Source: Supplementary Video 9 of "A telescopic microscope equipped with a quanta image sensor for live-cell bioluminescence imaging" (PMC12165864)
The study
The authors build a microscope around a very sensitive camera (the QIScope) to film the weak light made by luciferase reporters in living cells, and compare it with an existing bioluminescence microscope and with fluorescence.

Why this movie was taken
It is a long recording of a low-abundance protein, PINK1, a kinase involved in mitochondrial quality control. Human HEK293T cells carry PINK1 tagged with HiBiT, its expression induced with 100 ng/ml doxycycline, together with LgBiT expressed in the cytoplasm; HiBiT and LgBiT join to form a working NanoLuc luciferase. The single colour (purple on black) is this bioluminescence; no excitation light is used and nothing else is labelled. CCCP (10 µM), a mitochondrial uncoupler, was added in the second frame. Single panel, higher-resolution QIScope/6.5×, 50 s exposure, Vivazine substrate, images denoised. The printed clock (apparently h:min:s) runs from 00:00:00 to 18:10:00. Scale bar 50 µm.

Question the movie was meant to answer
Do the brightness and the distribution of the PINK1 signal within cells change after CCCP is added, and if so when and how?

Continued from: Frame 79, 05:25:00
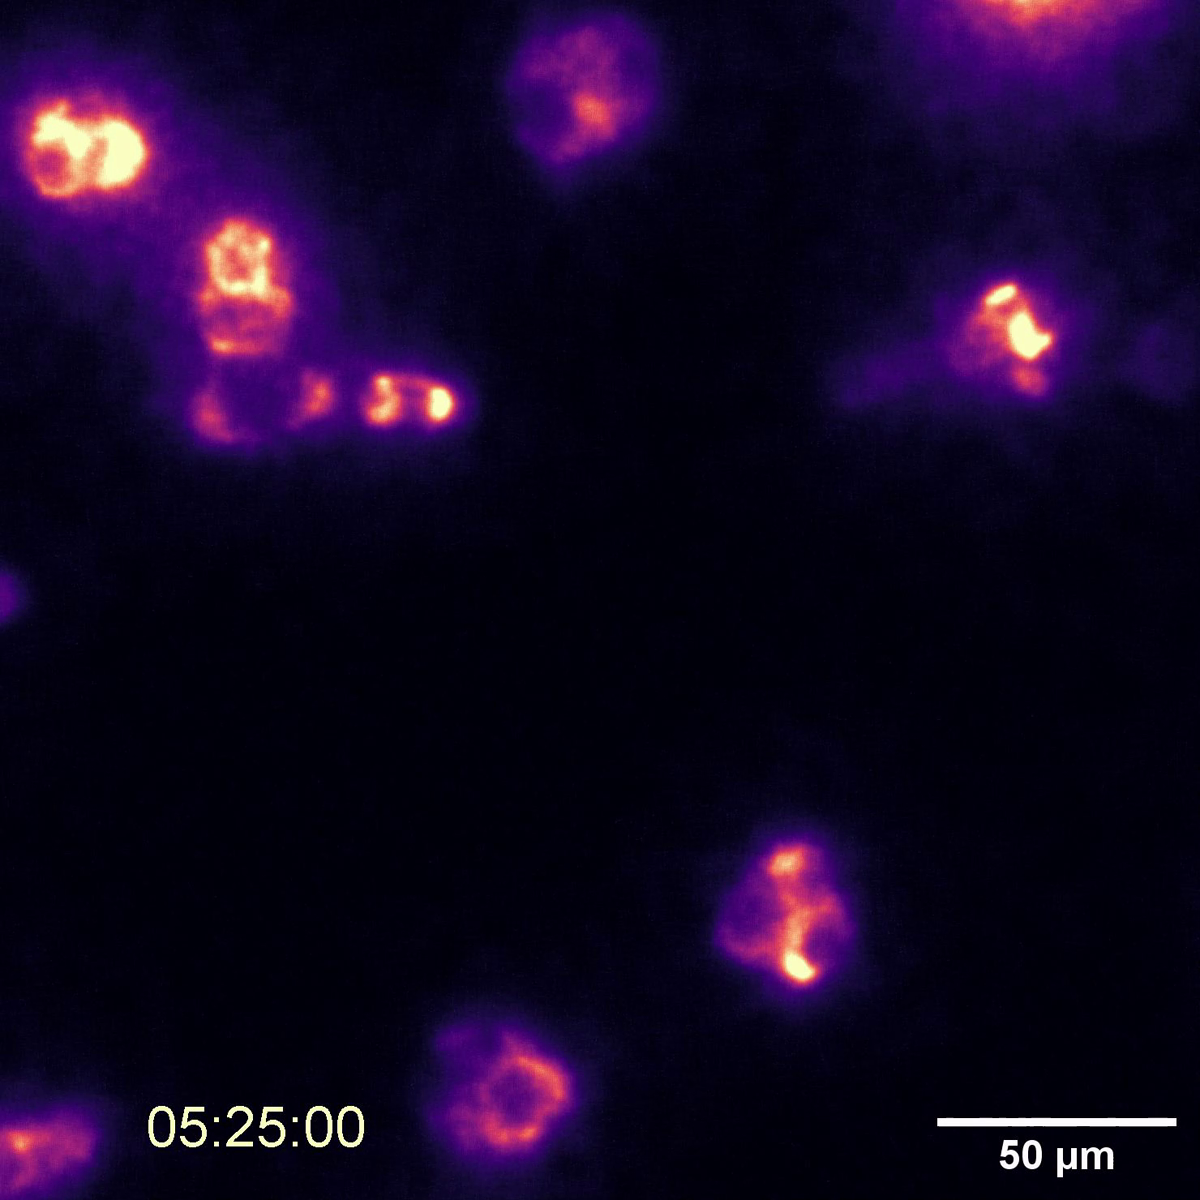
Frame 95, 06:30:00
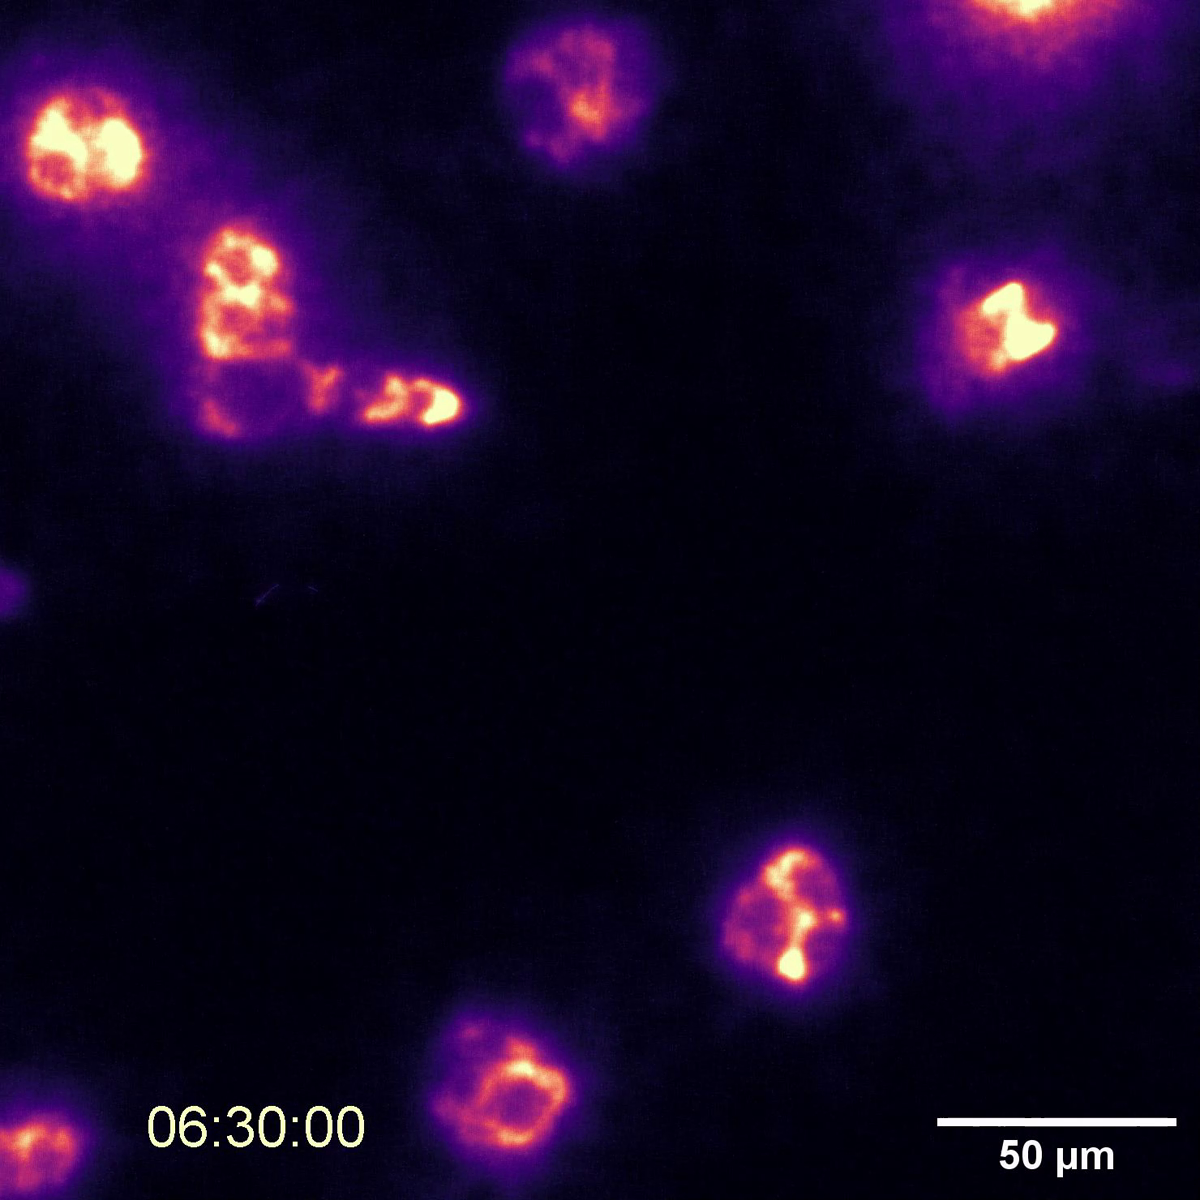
The touching pair keeps gathering PINK1 into one compact body, probably as depolarised mitochondria are packed closer together. Its two main bodies draw together and look joined in places by about 05:55, forming a single hourglass-shaped mass by 06:30; saturation may hide a narrow gap. The long process is gone by 05:35, and the surrounding cytoplasm is brighter again. The dimming at 05:25 was therefore probably tied largely to the change in cell shape, which weakens my suggestion that it showed redistribution.

Elsewhere, PINK1 still accumulates, mostly around existing structures. The rounded cell's lower part brightens around its dark centre, and the neighbour of the lower elongated cell strengthens the ring around its nuclear area. In the elongated cell, bright strands now link the end spot to the upper end and branch sideways between dark areas, probably where mitochondria are squeezed between nucleus and vacuoles. The spread cell's tip bodies enlarge while its nuclear area stays dark. The top cell still lags, perhaps because it makes less PINK1.

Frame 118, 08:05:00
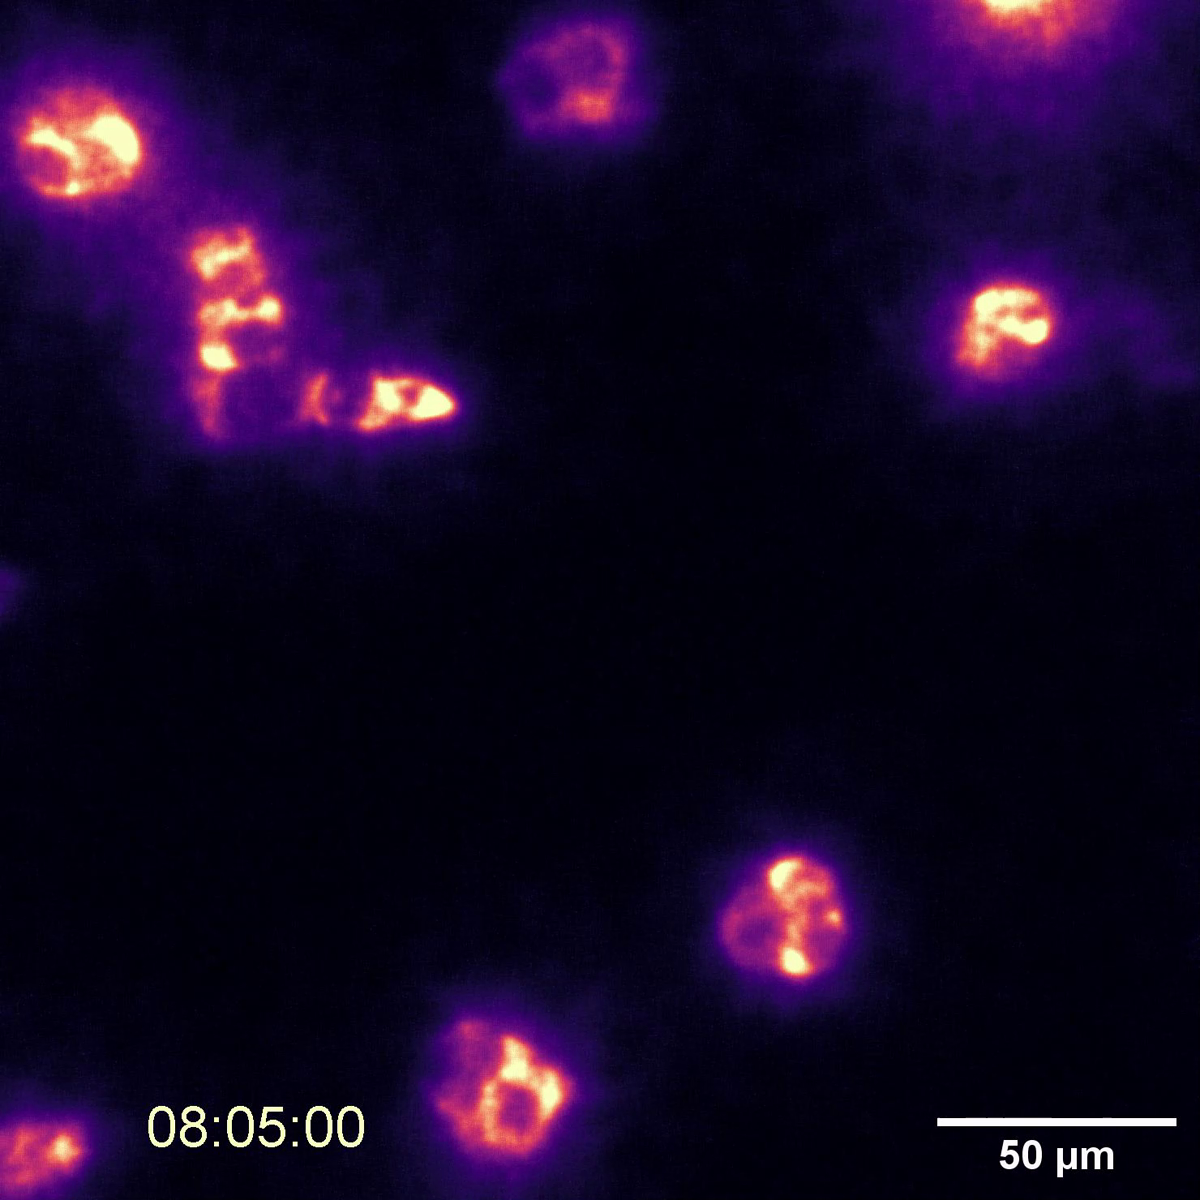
The cells' PINK1 signal peaks and turns over in this interval. Light climbs in most cells until about 07:30, then is roughly 10% lower by 08:05, in the top cell, the rounded cell, its upper neighbour, the touching pair and the lower elongated cell alike. Dim, unsaturated cells turn at nearly the same time, so saturation does not create the peak. Only the lower elongated cell's neighbour and the spread cell's tip level off instead. Cells that rose at very different rates but stop together probably share a limit, such as falling substrate or synthesis. Recovery of membrane potential can also drain PINK1, but in HeLa cells partially depolarised with CCCP that loss is out of step between cells [PMC6694515]. Mitophagy is possible but not shown.

PINK1-rich bodies also keep rearranging. The upper neighbour's saturated mass shrinks, its left part thinning to a strand by 08:05. The touching pair's two bodies look separate at 07:05, reconnect by 07:30, then form a smaller hooked mass, so the compaction I described at 06:30 was not lasting. A lobe extended at 07:30 becomes a round knob five minutes later and is gone by 07:45, as a bleb would. The rounded cell's rings break into bands between dark areas, probably as vacuoles or other organelles displace mitochondria, and the spread cell's tip bodies join more closely.

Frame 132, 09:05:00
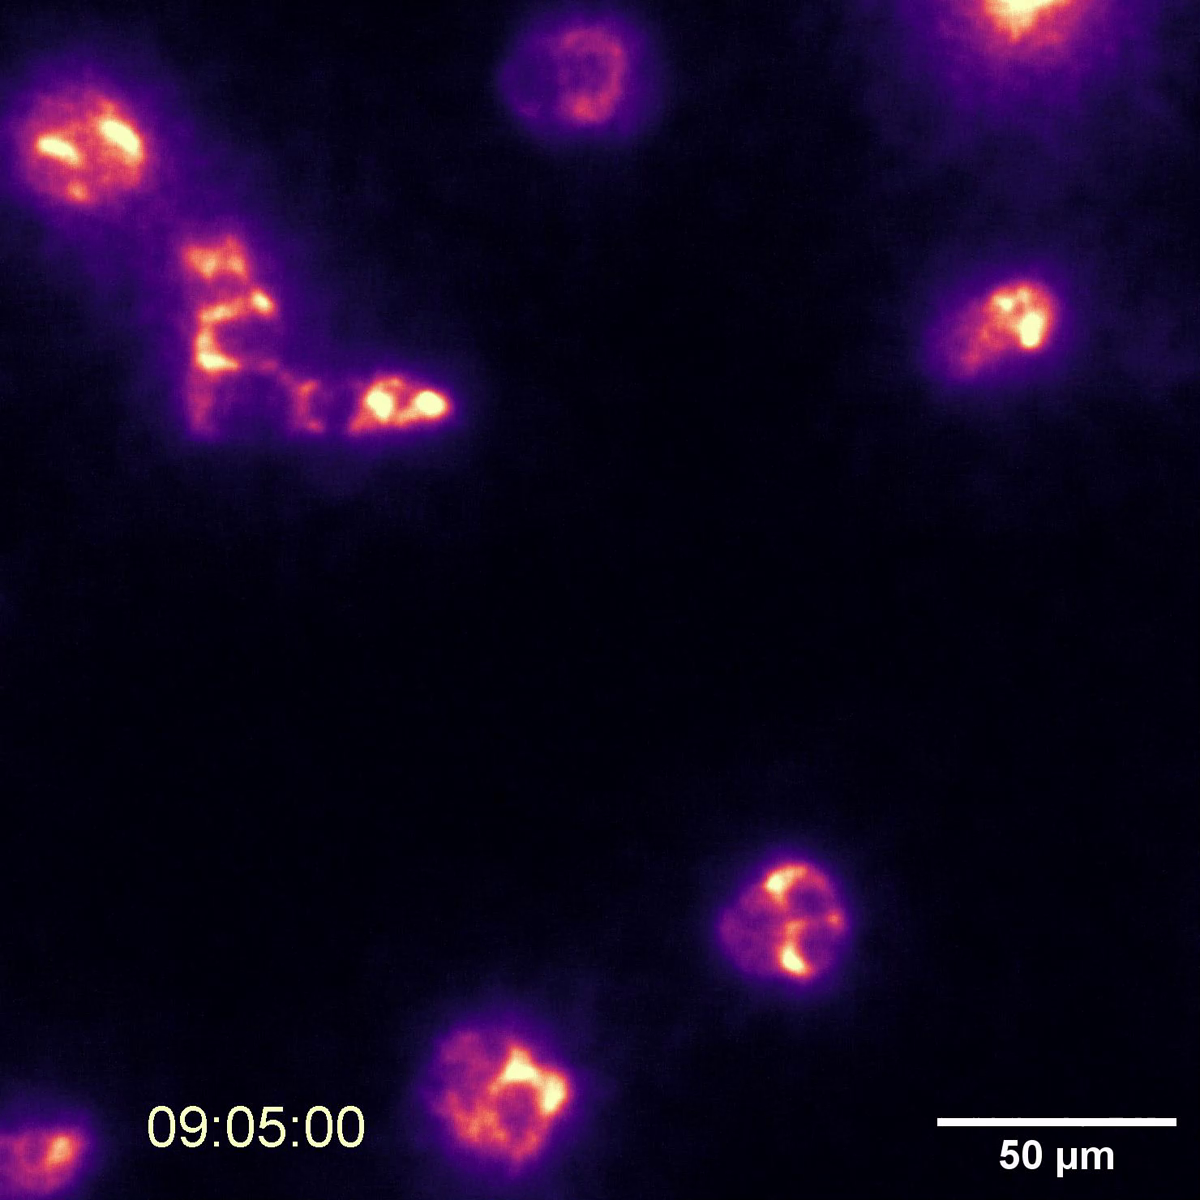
The cells' net loss of PINK1 signal continues, but not in every cell. The touching pair, the lower elongated cell, the rounded cell and its upper neighbour each lose about a tenth to a fifth, and the top cell's patch fades, while the lower elongated cell's neighbour and the spread cell's tip hold almost steady. A shared shortage of substrate or slower synthesis could drive the fading, with the cells that hold still making enough PINK1, or losing it slowly enough, to offset it; faster PINK1 turnover in the fading cells could also contribute.

PINK1 stays concentrated in non-nuclear bodies, which keep being reshaped. The upper neighbour's mass shrinks into separate pieces. The rounded cell's bands open into a C around a dark compartment by 08:45, and the lower elongated cell's central strand parts by 09:05, leaving bright caps against dark areas, probably as swelling vacuoles push mitochondria aside. The spread cell's tip bodies round up into two compact spots, so their closer joining at 08:05 did not last. Such spots could be tightly aggregated mitochondria, an arrangement seen within four hours of CCCP in HeLa cells given Parkin [PMC6609563], but Parkin and mitophagy are not shown here.

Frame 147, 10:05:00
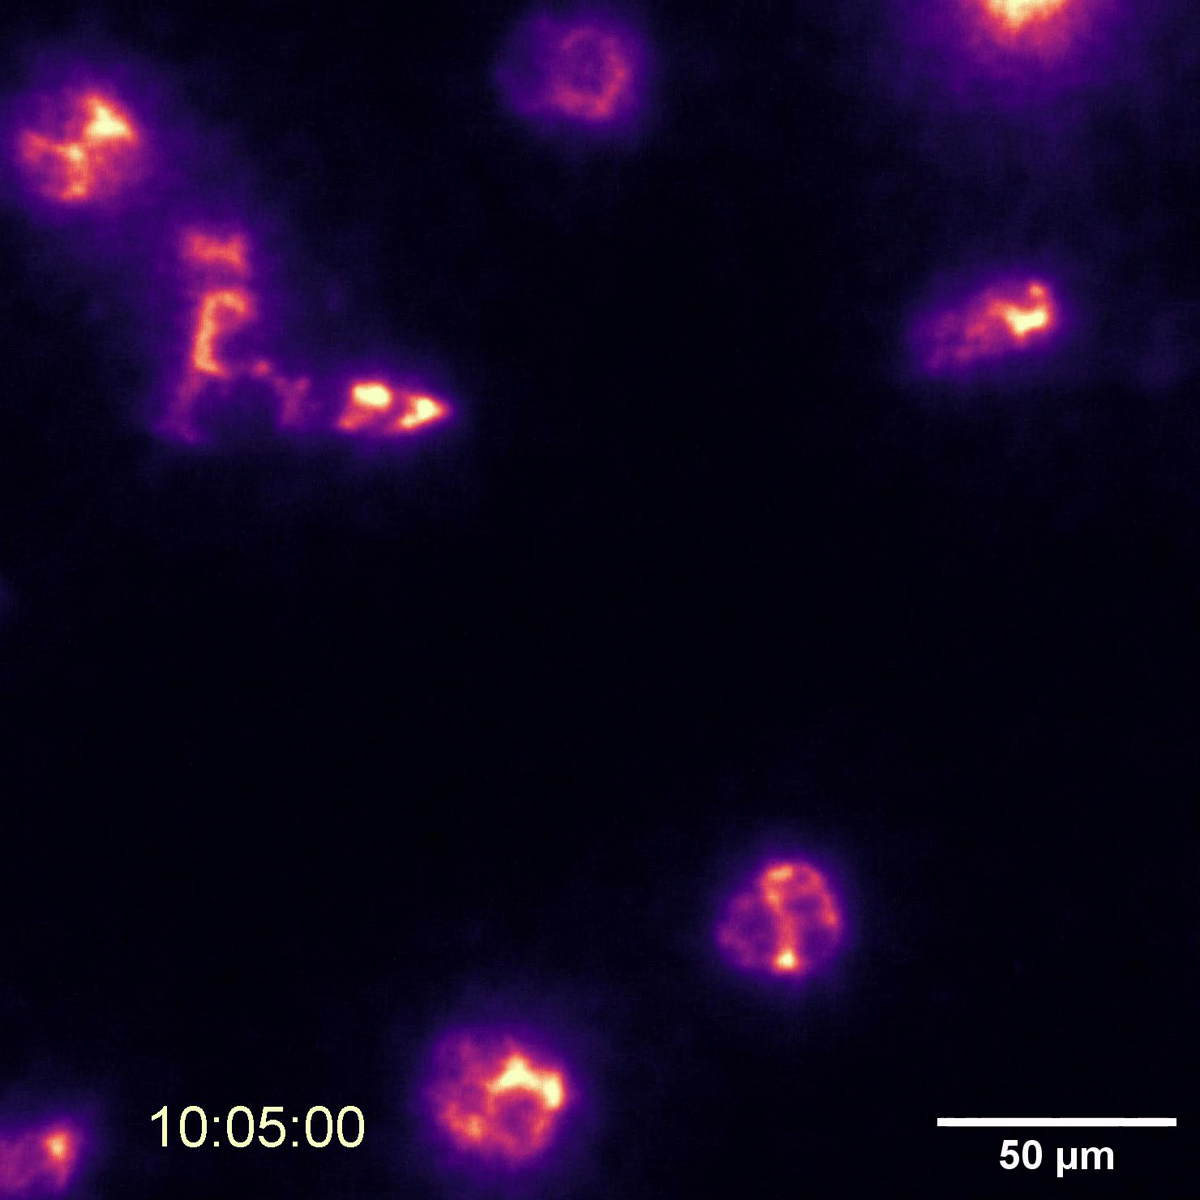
The cells keep losing PINK1 signal slowly while the remaining protein stays in non-nuclear bodies, so loss, or reduced light per PINK1, still outpaces synthesis in most. The rounded cell, its upper neighbour and the touching pair fade most, by about 12 to 23%, the lower elongated cell by about a tenth. The elongated cell's neighbour and the spread cell's tip still hold, although saturation in their brightest bodies could hide some loss. Such uneven dimming still cannot separate turnover, slower synthesis and substrate depletion.

PINK1-rich structures are being remodelled rather than dispersed. In the upper neighbour, one bright piece extends into a strand by about 09:45 that then forks, and the rounded cell's separate bright spot joins its C to make a hook by 10:05. These changes probably reflect depolarised mitochondria deforming around other compartments; mitochondrial fusion is not shown.

The lower elongated cell's parted strand rejoins by 09:15 and then thins, so that gap does not support progressive vacuole swelling. The spread cell's compact tip spots also become irregular by 10:00, so their rounding at 09:05 was not a stable end state.

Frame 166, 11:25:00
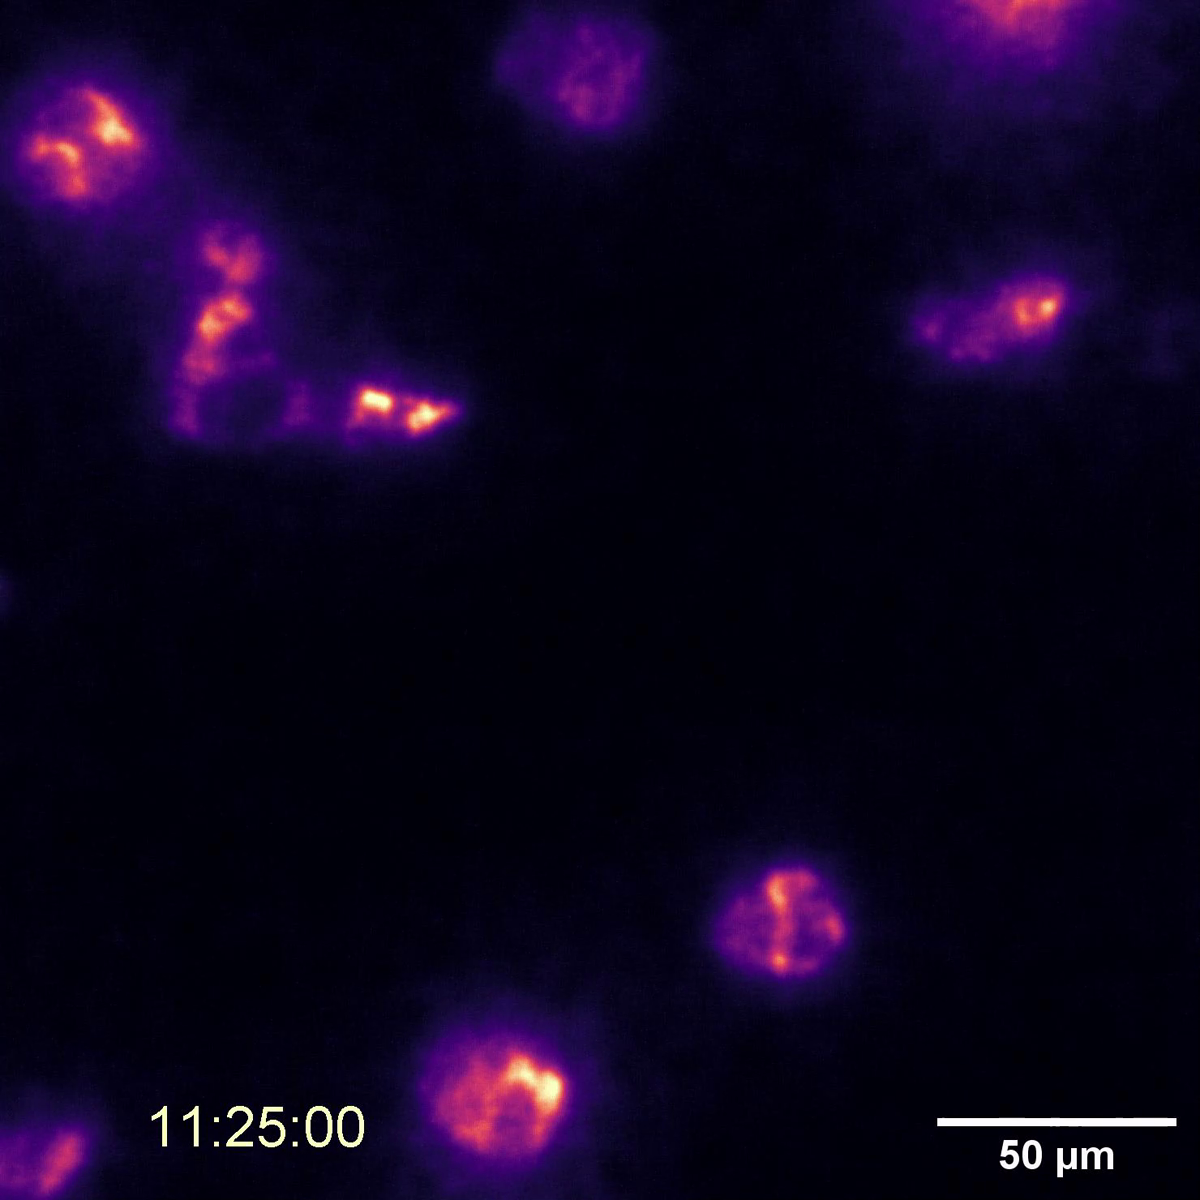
The cells' net loss of PINK1 signal has become general, which favours a shared cause such as substrate depletion or falling synthesis, without excluding turnover. The out-of-focus mass at the field edge loses its bright core steadily from about 10:50, and the touching pair's hooked mass dwindles to a small, dimmer patch. Loss is still uneven: the lower elongated cell's neighbour fades least, by about a tenth, and the spread cell's two tip bodies shrink a little but stay bright and separate, while the signal around its nuclear area is faint.

The remaining PINK1 is still carried on non-nuclear structures that slowly reshape. The rounded cell's hook becomes beaded by 10:30, then contracts into a lumpy mass by about 11:00, so the hook I described was temporary; its separate upper body folds from an H into a V. The upper neighbour's forked strand parts into two pieces. Such changes probably reflect clustered mitochondria shifting around other compartments. The top cell's ring blurs into mottling as it fades, perhaps through reorientation. Nothing here shows mitochondria being delivered to lysosomes.

